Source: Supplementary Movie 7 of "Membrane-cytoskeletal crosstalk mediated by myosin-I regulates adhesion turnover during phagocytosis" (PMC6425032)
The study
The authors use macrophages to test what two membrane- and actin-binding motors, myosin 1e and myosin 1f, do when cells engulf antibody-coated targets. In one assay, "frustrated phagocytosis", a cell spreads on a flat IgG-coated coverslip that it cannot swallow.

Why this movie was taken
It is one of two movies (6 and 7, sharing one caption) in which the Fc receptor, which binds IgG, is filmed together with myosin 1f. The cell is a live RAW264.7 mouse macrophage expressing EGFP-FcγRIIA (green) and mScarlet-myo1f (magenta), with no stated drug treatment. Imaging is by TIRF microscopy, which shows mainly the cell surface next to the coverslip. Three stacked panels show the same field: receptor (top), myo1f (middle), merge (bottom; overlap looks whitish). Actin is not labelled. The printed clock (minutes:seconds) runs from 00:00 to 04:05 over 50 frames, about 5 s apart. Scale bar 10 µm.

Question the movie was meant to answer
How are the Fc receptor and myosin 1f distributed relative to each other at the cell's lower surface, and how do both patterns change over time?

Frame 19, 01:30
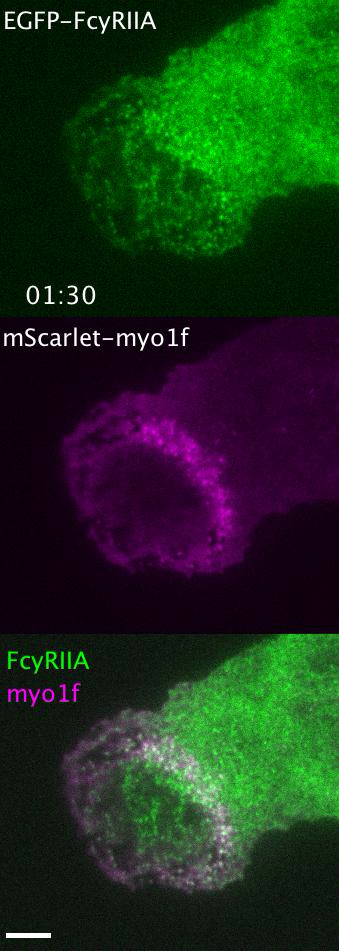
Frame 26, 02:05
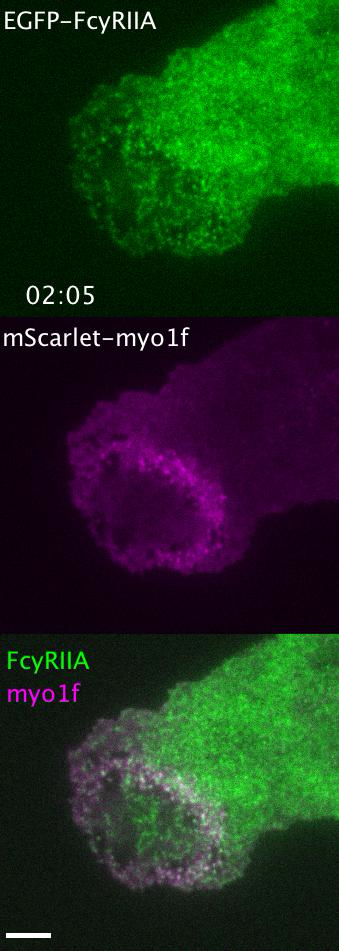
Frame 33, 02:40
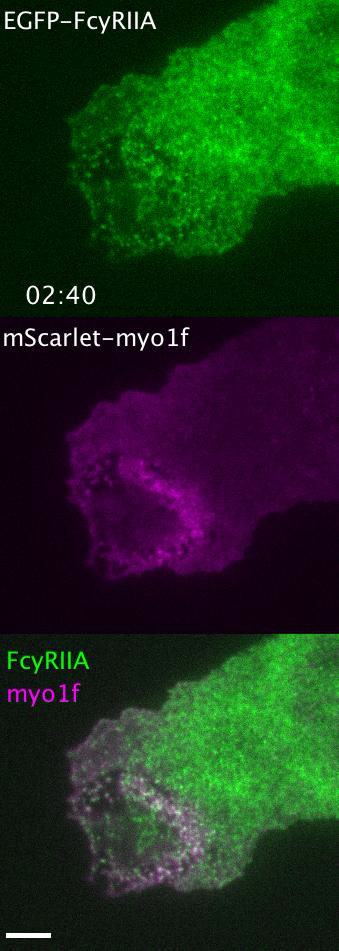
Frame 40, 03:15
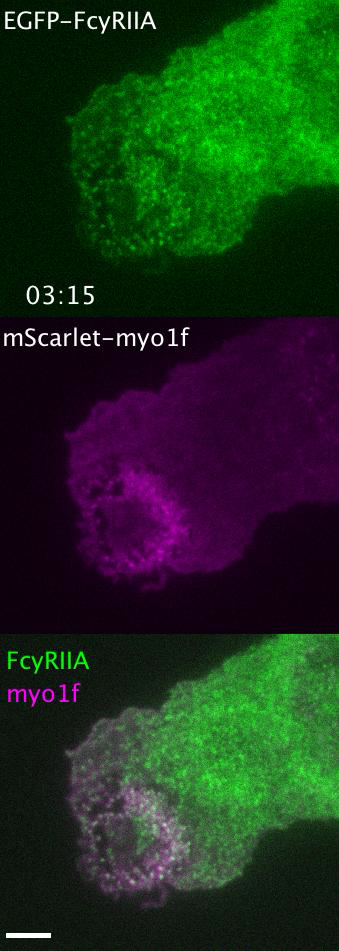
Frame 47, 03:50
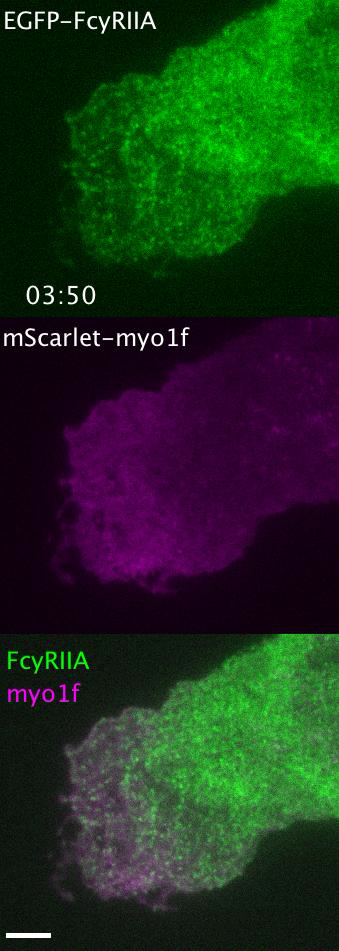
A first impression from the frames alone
The band leaves the membrane in a different state: darker for myo1f ahead, evenly myo1f-positive behind. In the close-ups the ring interior is darker for myo1f than the membrane left outside it, and after closure the whole former contact carries smooth myo1f. So the band is not a pulse that returns to baseline but a boundary between two states. Much of the lower interior also has low diffuse receptor with bright chains, and becomes more uniform after the band passes. One reading is that interior membrane is partly raised, held down at the chains, and the band zippers it onto the IgG. Another is a lasting change in lipid or cortex. The upper interior at 00:00 is receptor-bright yet myo1f-poor, so height alone cannot explain everything.

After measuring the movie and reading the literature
Closing myosin ring: mostly pulse, small step
In the one filmed cell whose myosin 1f ring closes inward, the ring is mostly a passing pulse, with a small and analysis-dependent rise in myosin left behind it that would fit the known inside and outside compartments of actin waves, though actin was not labelled here.

Two limits come first. This is the only movie with an inward-closing myo1f ring, so every claim about what the ring leaves behind is 1 of 1 cells. Neither actin, lipid nor a plain membrane marker was filmed with myo1f, so the cause is untested.

The contact starts with a myo1f ring around a dark interior, and over four minutes the ring moves inward and closes. Most of the signal is a pulse. At a fixed place myo1f climbs from 31-42 to 111-124 and returns to 40-48, near the 31-40 of cell body the ring did not cross. Under it may lie a small step. In pixels far from bright myo1f and from the cell edge, divided by cell-body level, it goes from 0.89 to 1.13, a ratio of 1.26, and 1.19-1.31 across three exclusion distances. Against this, the same comparison without exclusion is null, 1.00 (0.91-1.05), and reversed in the lower contact. The interior fills from 26 to 49.5 before the ring arrives and is no darker than the far exterior after frame 25-29. After closure the trail is graded by age, not even.

Other movies change the meaning. In Movies 5 and 6 (2 of 2) myo1f is also lower inside than outside, in 11 of 12 sampled frames, weakly in four of them. There the band moves outward, so the membrane behind is the darker one. The better rule is inside versus outside, though in those cells the outside is also a protruding edge. This fits circular actin waves, reported to enclose membrane stripped of cortical actin, and Dictyostelium waves whose two territories grow and shrink reciprocally. In Movie 13 one WT wave moving inward trails diffuse actin, by eye. That cortex, and with it myo1f, returns as the compartment closes is inference.

Zippering is weak as a general account: in the upper interior myo1f rises while receptor falls. In the lower contact both can rise, so local height change remains possible. Membrane dye in Movie 15 is inconclusive but gives no clear sign of a raised interior.

Receptor contrast drops (CV 0.345 to 0.235) while the pattern survives (correlation 0.81). The authors told reviewers that receptor puncta brighten, dim and persist. Diffuse myo1f ahead and behind is not discussed in the text read, although Fig. 3a shows the pale interior.

Verdict: a pulse with a small, analysis-dependent asymmetry in one cell, probably ordinary actin-wave compartment biology.

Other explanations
1) Slow decay tail, no second state (0.25). For: trail graded by age towards body level; far exterior equals body within about 5 units; unmasked test null. Against: early deep interior is 0.8-0.9 of body, below the trailing level at all three exclusion distances.
2) Zippering/height as main cause (0.1). For: in the lower contact receptor also rises (1.23, 1.13-1.35; p10 52 to 64), and M/G there is 0.94-1.28 with 10 px exclusion, so height is not excluded locally. Against: in the upper interior M rises while receptor falls (M/G 1.19-1.22); bright receptor loci fall. Movie 15 membrane dye is 108-124 where actin is cleared and 84, 91, 124 at three ring positions (frame 21): overlapping, not clearly raised, one row, thickness-confounded.
3) Phosphoinositide recruitment of myo1f: not separable from the best explanation without a lipid sensor.
4) Artefact or analysis selection (0.1). Haze outside the cell 1-2 units within 10 px; body drift +10% divided out, about a quarter to a third of the raw rise; bleaching acts the other way; GFP bleed-through disfavoured by low M in the receptor-bright upper interior. The step's dependence on masking keeps this alive.

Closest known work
Nearest, PMC12111861 (opened, passages): review summarising Masters et al.; circular waves in frustrated phagocytosis segregate inside from outside, with cortical actin, spectrin and PI(4,5)P2 depleted inside. Same assay and compartment logic. Left as new: only that diffuse myo1f follows it weakly during inward closure, in one cell. The primary Masters paper was searched for, not found openly, not read, so prior myosin-I data there are not excluded.
PMC2851664 (opened, passages): Dictyostelium waves separate two cortex/phosphoinositide areas that grow and shrink reciprocally; myosin-IB at the front. Differs in organism; no myosin-IB step between territories in passages read.
PMC2907310 (abstract only): bistable cortex model of such a boundary.
PMC3991602 (opened by keyword, only references returned; abstract): myosin-IB wave association requires membrane and actin binding.
PMC13142426 (opened, passages): myo1e/f phagocytic podosomes; no ahead/behind result in passages read.
PMC4789268 (opened, passages): FcγR microclusters on bilayers; no myosin in passages read.

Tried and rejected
Unmasked fixed-lag comparison: null; I judge it contaminated by ring flank and cell edge, but it counts against a robust step. Matched distance from the front: small exterior excess at 25-32 px, inconsistent near the band. Depth-from-edge profiles in Movies 5/6 replaced by per-angle ridge sampling. Membrane profiles in Movies 15/16: single rows on display-scaled inverted video, qualitative only. Movie 13 viewed, not measured. Zippering rejected as a general account, not locally.

